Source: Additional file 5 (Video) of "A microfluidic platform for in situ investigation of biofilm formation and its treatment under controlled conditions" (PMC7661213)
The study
The authors build a flow chamber with three inlets merging into one channel, and use it to film Escherichia coli (strain DH5α) on the glass floor under laminar flow, testing how growth medium affects surface-attached bacteria.

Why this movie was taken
To compare two media side by side in one chamber under otherwise identical conditions. Bacteria suspended in PBS were injected through the central inlet for 1 h; that inlet was then closed and sterile media were perfused from the two outer inlets (200 µl/min each, about 25 °C). The field lies at the interface of the two media: the top half is in contact with rich tryptic soy broth (TSB), the bottom half with nutrient-poor modified M9 minimal medium. Label-free bright-field, 40x objective, no fluorescent marker. Images were taken every 10 min; the printed clock, in hours, runs from 00 to 63. Scale bar 100 µm.

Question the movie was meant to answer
How do the attached bacteria cover the glass over time in each half of the field, and do the two halves differ?

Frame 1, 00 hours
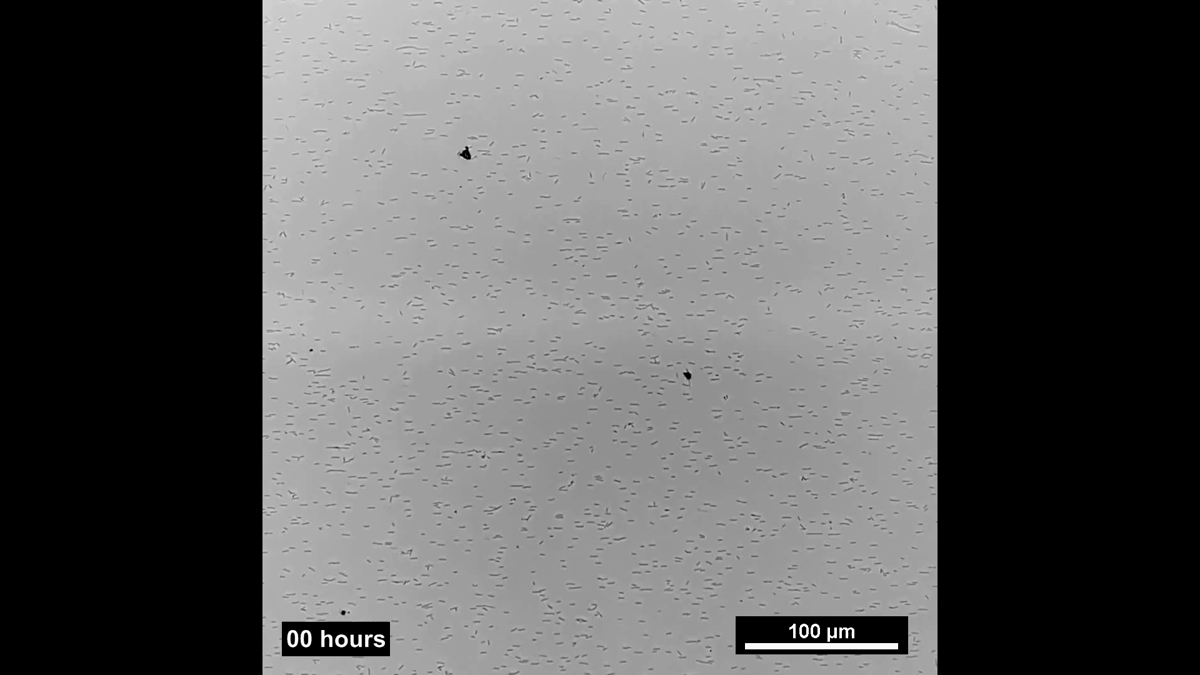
The system is a founding population of *E. coli* DH5α held on glass beneath flowing medium. A rod settles out of suspension, is held first by weak physical forces, and may then anchor more firmly through surface adhesins such as fimbriae. If nutrients allow, it elongates and divides; its daughters either stay and build a colony, with matrix eventually binding them into a biofilm, or leave with the flow. Coverage is therefore the balance of growth and retention against detachment. With the inoculum inlet closed, new cells should come mainly from those already attached. The experiment asks how rich TSB and poor M9 shift that balance under shared flow and temperature; DH5α, a K-12 laboratory strain with biosynthetic defects, probably grows slowly in minimal medium.

At 00 hours the bacteria form a sparse single layer: mostly separate rods a few micrometres long, with some end-to-end pairs, longer filaments and small clusters, but no colonies. Most cells lie parallel to the channel axis, suggesting that shear oriented them as they attached, while a minority sit at angles. Both halves are seeded, the M9 side perhaps somewhat more densely, so a later TSB advantage could not be explained by a head start. Neither medium has yet left a visible mark.

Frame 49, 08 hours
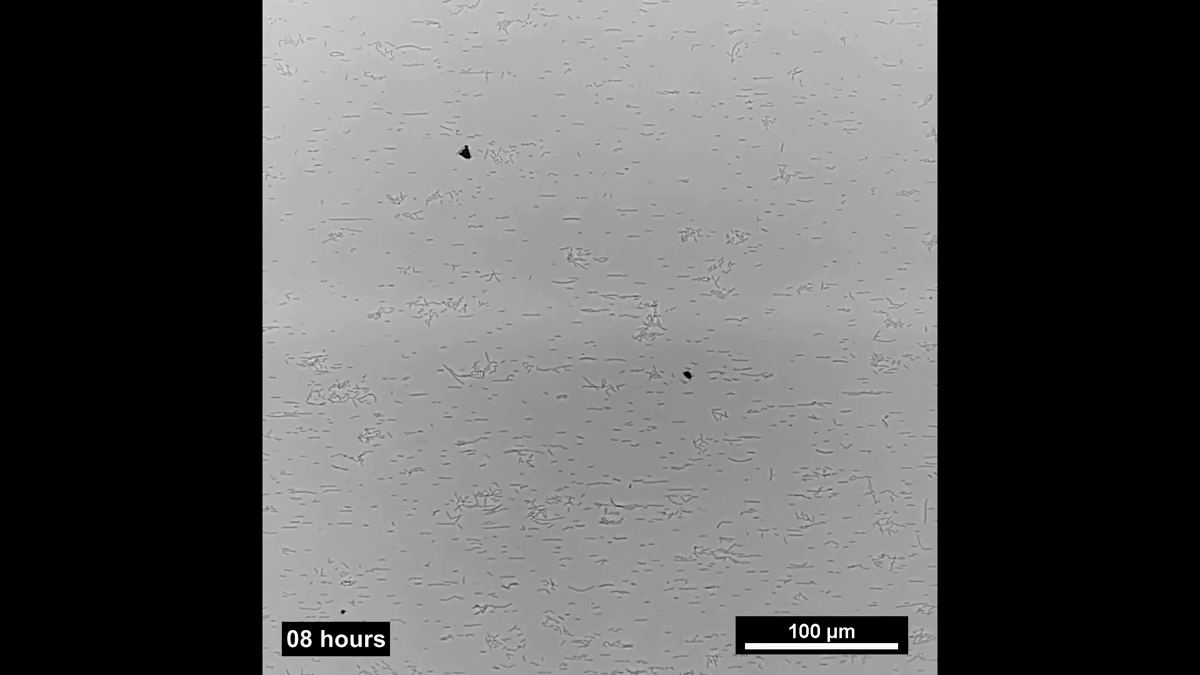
The attached bacteria are now growing, but the population is splitting into lineages that keep their daughters and lineages that lose them. Rods lengthen together, peaking near 2 hours, then shorten again, as expected of a first, partly synchronous division after nutrients arrive. From about 4 hours, groups of a few cells grow in place into loose microcolonies of a dozen or more. Their gradual, local expansion points to division rather than capture of drifting cells. Sister rods splay across the flow, probably because anchored poles make growing chains buckle.

Meanwhile, lone rods between colonies thin out. On the TSB side this loss exceeds growth: cover dips below its starting value, bottoming near 6 hours, and is only beginning to recover. M9 cover rises by about a quarter in the first 2 hours and then roughly holds.

Both halves form microcolonies, and M9 stays fuller, in line with its denser seeding. The halves already differ in form: long flow-aligned chains or filaments are about twice as common in M9, while TSB singles are mostly short, as expected if they divide and shed unattached daughters. M9 cells may separate or release daughters less readily; the frames do not trace this. Early M9 growth may draw on cellular reserves or usable medium nutrients, weakening my expectation of slow growth there.

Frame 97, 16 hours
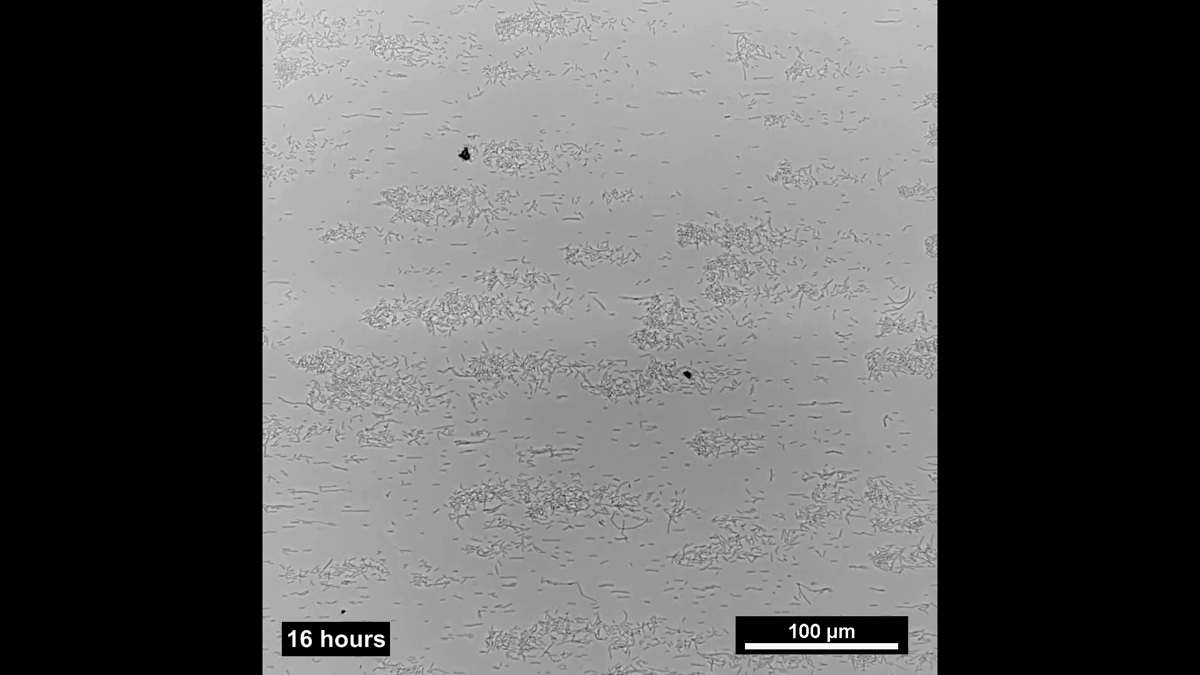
The retained lineages now dominate, turning compact microcolonies into long, mostly single-layered streaks, several over 100 µm. Their left edges stay nearly fixed while loose tails extend rightward. A clump of material that lodges at about 12 hours also slips rightward before washing away near 15.5 hours, so flow probably runs left to right. Dividing cells fill the dense heads. Daughters that lose their hold probably slide or reattach just downstream, so short-range recapture now seems to supplement the division-driven growth I described earlier; in another *E. coli* flow chamber at moderate shear, about half of the detached cells reattached downstream (PMC11263347). Neighbouring streaks are starting to merge.

Between streaks, much of the glass remains sparse. Some chains and filaments barely change for hours, suggesting arrested growth or steady shedding of daughters; attached non-dividers are known from that study too. One bowed chain roughly 30 µm long near the interface persists past 15 hours and is gone by 16, consistent with detachment.

Streaks expand in both media, but TSB now gains faster: its cover about doubles in these eight hours, against roughly a one-and-a-half-fold rise deep in M9, which remains fuller only because it started ahead. Nutrients diffusing across the interface may be feeding nearby M9 cells, but growth far from it suggests M9 itself still supports division.

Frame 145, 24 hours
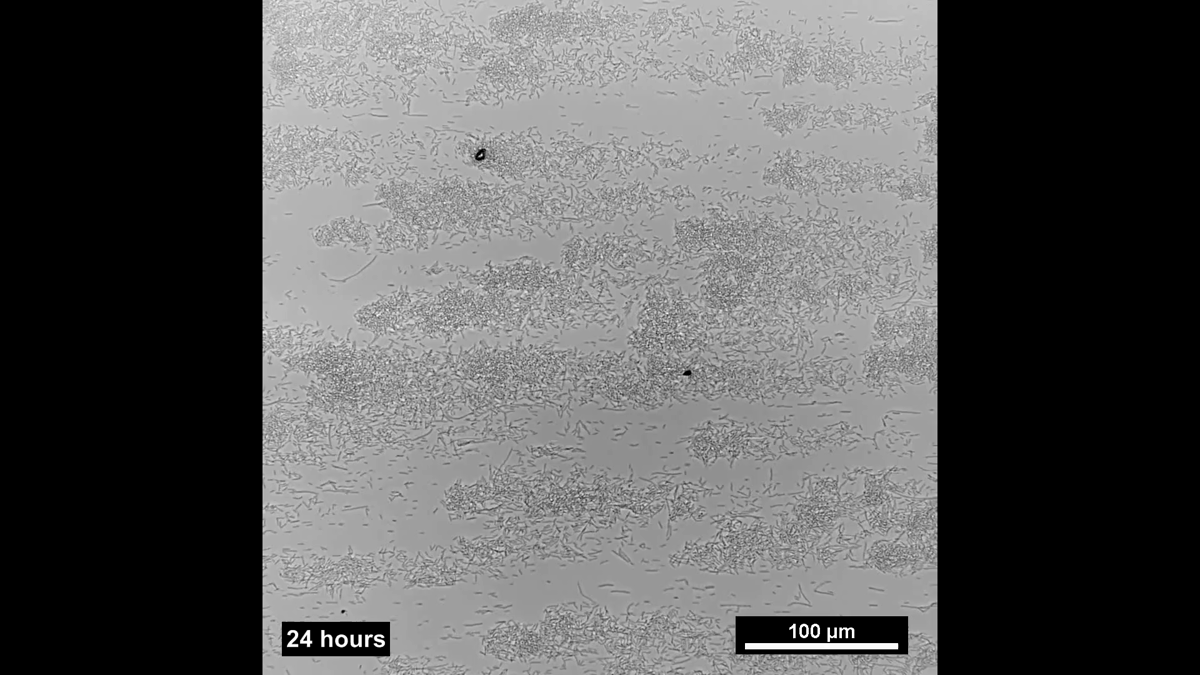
Colony growth and short-range spread are now closing the glass, turning separate streaks into broad, merging bands. Dividing rods fill the heads, which become crowded and darker by 22 to 24 hours, so some cells are probably tilting or stacking, though bright-field cannot confirm this. Upstream fronts creep only a few micrometres, as expected from growth pressure against the flow, while some tails advance tens of micrometres downstream, too asymmetric for pushing alone.

A bent chain about 28 µm long appears within ten minutes on open TSB-side glass after 19 hours, direct support for capture from the flow. It stays and lengthens to at least 37 µm by 24 hours, so a captured chain can keep growing where it lands. A dark particle fixed in place since the start slips about 10 µm rightward between 22 and 24 hours, further support for a left-to-right current.

TSB cover rises about 2.2-fold and deep M9 cover about 1.6-fold, less than expected from unhindered division in rich broth at 25 °C, so most daughters are probably still lost. The TSB side overtakes deep M9 at about 20 hours despite its sparser seeding, so its advantage is now in cover as well as rate; the densest band still lies near the interface, where seeding was denser and the media mix.

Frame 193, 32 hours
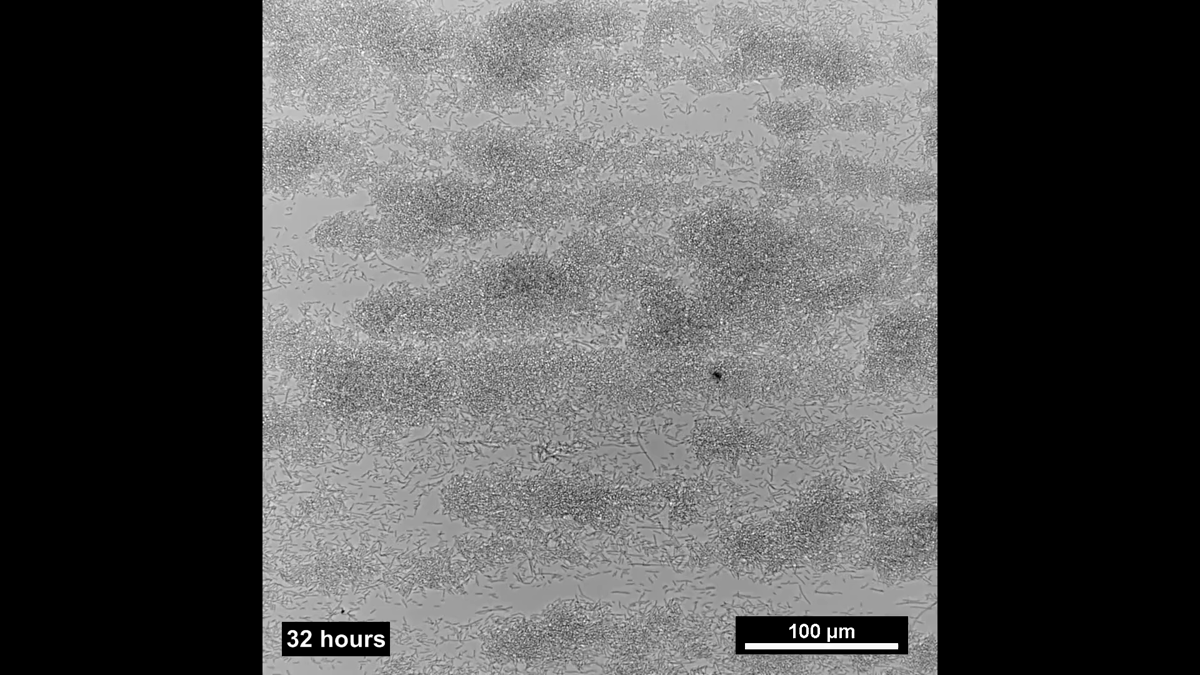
The biofilm is now shifting from spreading sideways to building upward, because the colony cores have run out of free glass. Steady division packs the heads until single rods blur into dense, speckled patches, most clearly after 28 hours. In other *E. coli* colonies, crowding tips anchored cells upright and pushes daughters into a second layer; the same probably happens here, with matrix perhaps helping to retain them. Upstream fronts still move only a few micrometres, while tails fill in and neighbouring bands fuse.

Recruitment and partial loss both continue. Scattered short rods populate the formerly bare TSB-side strips, probably daughters captured from the flow. The bent chain grows until one end meets the colony beside it; at about 27.5 hours its upstream end lets go and it swings round to trail downstream from that colony, where it remains at 32 hours. One anchored end is therefore enough to hold a chain, and the swing confirms the flow direction.

The TSB advantage is clearer but still modest: its colonies form broad connected sheets, whereas M9 keeps more open lanes of flow-aligned rods. Several M9 colonies also become dense, so M9 limits coverage without preventing local thickening.

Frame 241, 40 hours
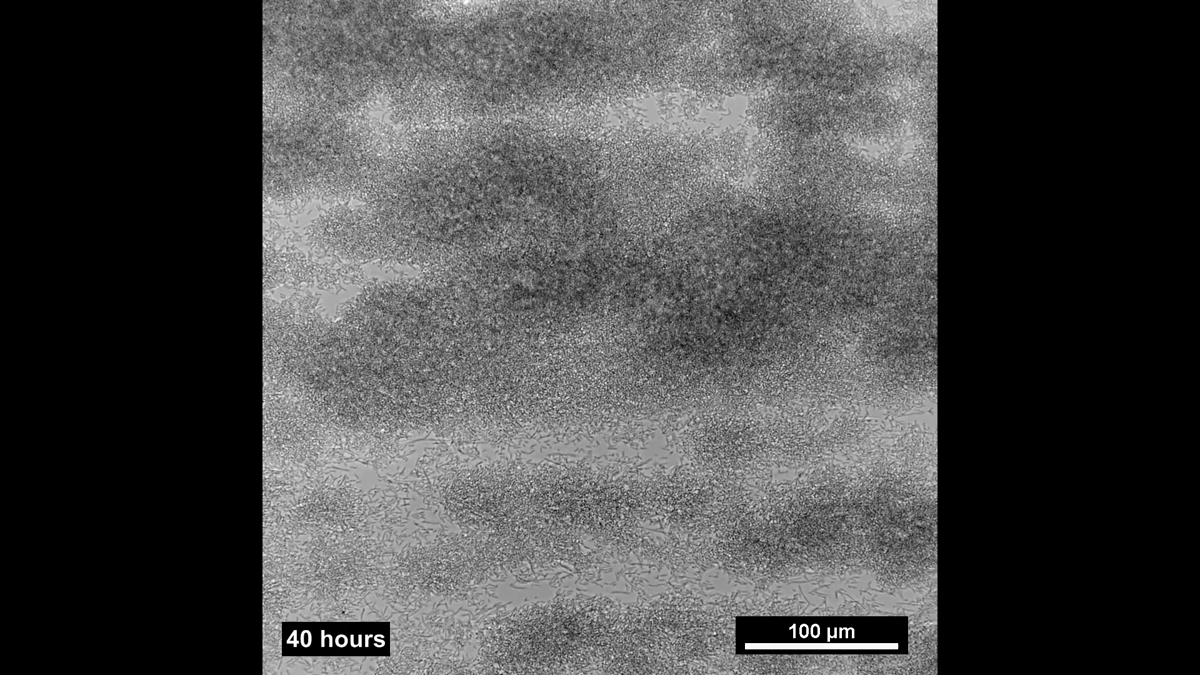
The two media now produce clearly different communities: TSB-side colonies fuse into a nearly continuous, thickening mat, while M9 colonies stay as separate islands. Until about 36 hours, TSB-side bacteria mainly close the gaps between colonies. Their cores then darken and broaden, and single rods blur, so cells are probably stacking in layers, with growth outrunning shedding. A few TSB lanes stay open.

M9 colonies hold nearly the same outlines, with flow-aligned rods still sparse between them, but several cores keep darkening, most strongly downstream. Division there continues to build some layers, while most daughters that leave do not settle in the lanes. Averaged over the half, M9 darkens far less than TSB. DH5α's biosynthetic defects may slow growth as carried-over reserves dilute out, but the downstream cores show it has not stopped.

The mat ends along a flow-parallel edge roughly 50 µm into the nominal M9 half, consistent with nutrients diffusing across or an off-centre interface. This sharp contrast supersedes my "modest" advantage. Loss continues too, and not only cell by cell: a loose M9 cluster about 40 µm long lifts off within half an hour at about 34 hours, leaving clean glass, as expected if its cells were bound to one another better than to the surface.

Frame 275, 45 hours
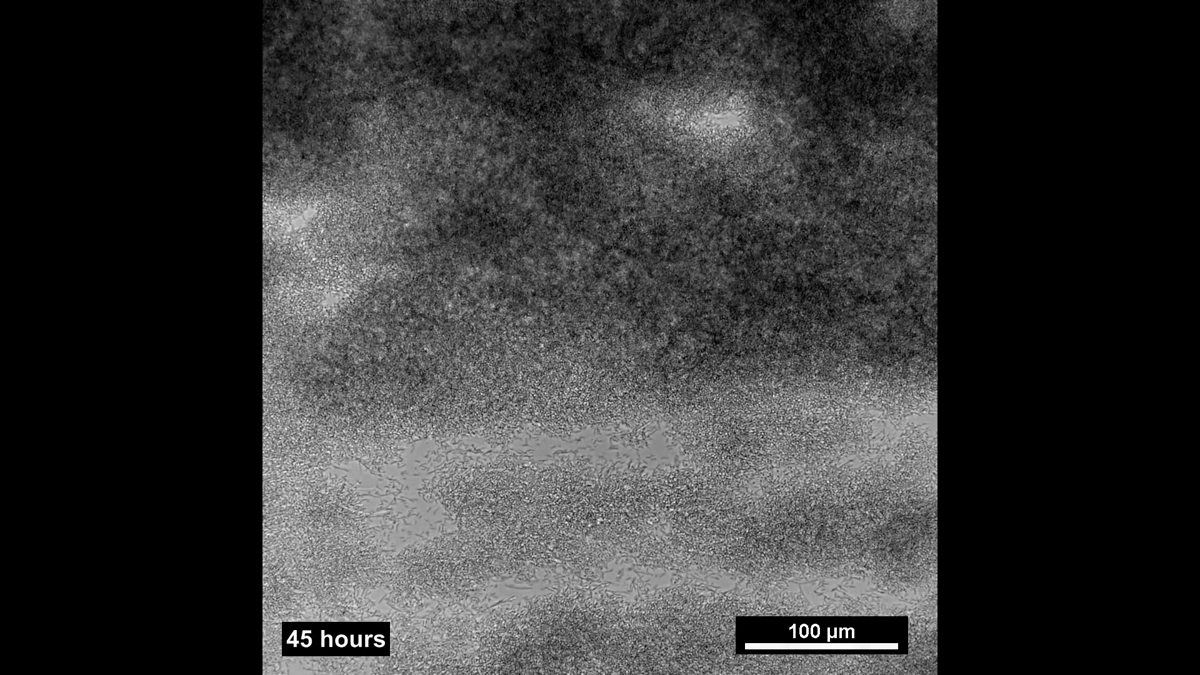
The TSB-side biofilm is now growing mainly in thickness, probably because dividing cells keep stacking and a deeper mat retains more daughters. Thickening and gap closure run together: the mat darkens throughout, fastest where it lies deepest in TSB, and its rods blur into cloudy patches. Bright-field cannot count layers, but this suggests thickening over most of the TSB side.

The largest TSB gap shrinks from about 90 to 25 µm, closing mostly from its upstream end while the downstream colony's front moves less than 10 µm. This extends the earlier asymmetry: growth plus downstream displacement or recapture closes glass faster than advance against flow.

M9 colonies approach a plateau, but not together. The colony farthest from TSB darkens until about 44 hours, the large downstream one holds steady, and the central one pales slightly; some adjoining lanes lose scattered rods. Shedding probably now matches division in most of them. In a companion chamber fed M9 alone, colonies still darken at this age, so M9 need not be what stops them; seeding differs there, and shear or neighbouring growth could matter here. The mat still stops at a bare lane near the interface; free glass alone does not let it advance, which favours nutrient supply as the limit, though local shear could contribute.

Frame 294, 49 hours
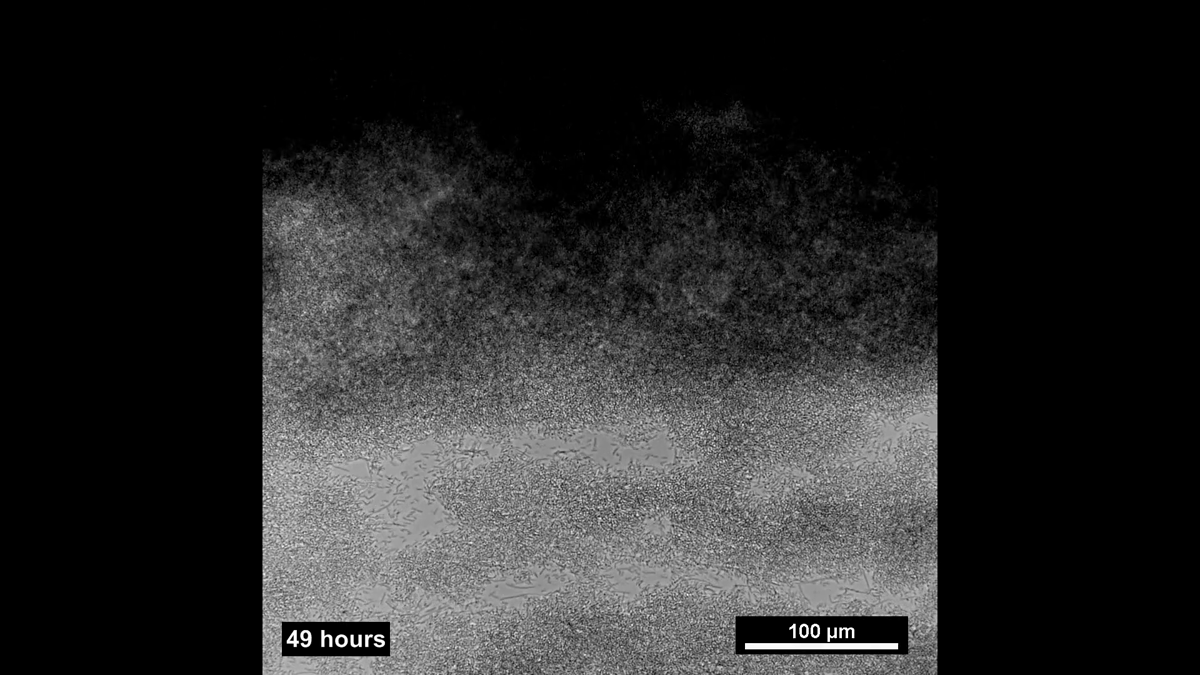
The TSB-side biofilm is now thickening along a gradient, most where it lies deepest in rich medium. The last large gap fills with rods by about 46 hours; the smaller upstream gaps fill later. From 47 hours the mat farthest from the interface stops nearly all detectable light, and by 49 hours this zone reaches about 90 µm into the field. Its boundary moves tens of micrometres in two hours, far faster than the colony fronts did, so layers are probably building in place rather than cells migrating. Growth on the chamber roof could add to the shading, and saturation hides true thickness.

The strip nearest M9 hardly darkens, and its edge holds still. That fits growth limited by TSB components diluted by mixing across the interface, though uneven shear remains possible.

M9 colonies now lose cells on balance: their cores pale further and small bare patches open or widen within them, extending the stalled growth noted earlier. Whether the cells are starved or merely poorly retained cannot be told here.

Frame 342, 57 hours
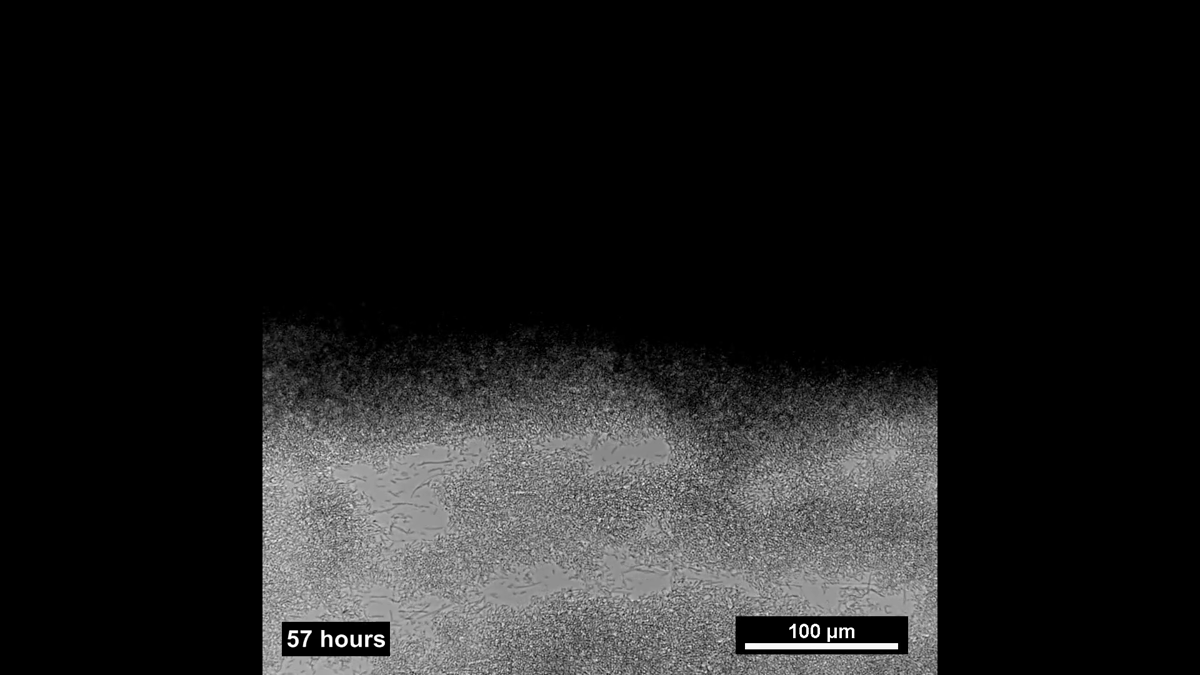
The TSB-side biofilm thickens until almost its whole width stops detectable light, then its opaque front stalls near the interface. The front crosses about 90 µm downstream between 49 and 51 hours, while the upstream side catches up mostly by 53 hours; after 55 hours both barely move. Because a mat already covered this glass, the advance is probably successive regions crossing an opacity threshold as layers build, not cells migrating. The downstream lead may reflect recapture of shed daughters, though sheared material or roof growth could contribute.

The strip nearest M9, which I said hardly darkened, is now partly opaque, so it lagged rather than stopped, and its shaded edge shifts 10 to 30 µm toward M9. The largest shift is a dark tongue that spreads over a small colony just downstream of the bare lane. Growth on diluted TSB could feed it, or loose upper layers could be overhanging from the mat. Elsewhere light still recovers over several tens of micrometres toward the bare lane, supporting a steep nutrient limit there.

M9 colonies away from the interface keep their outlines without thickening. Some small downstream gaps near the interface partly fill, while the large upstream gap loses many short rods and retains a few long chains or filaments: local capture or growth and loss coexist.

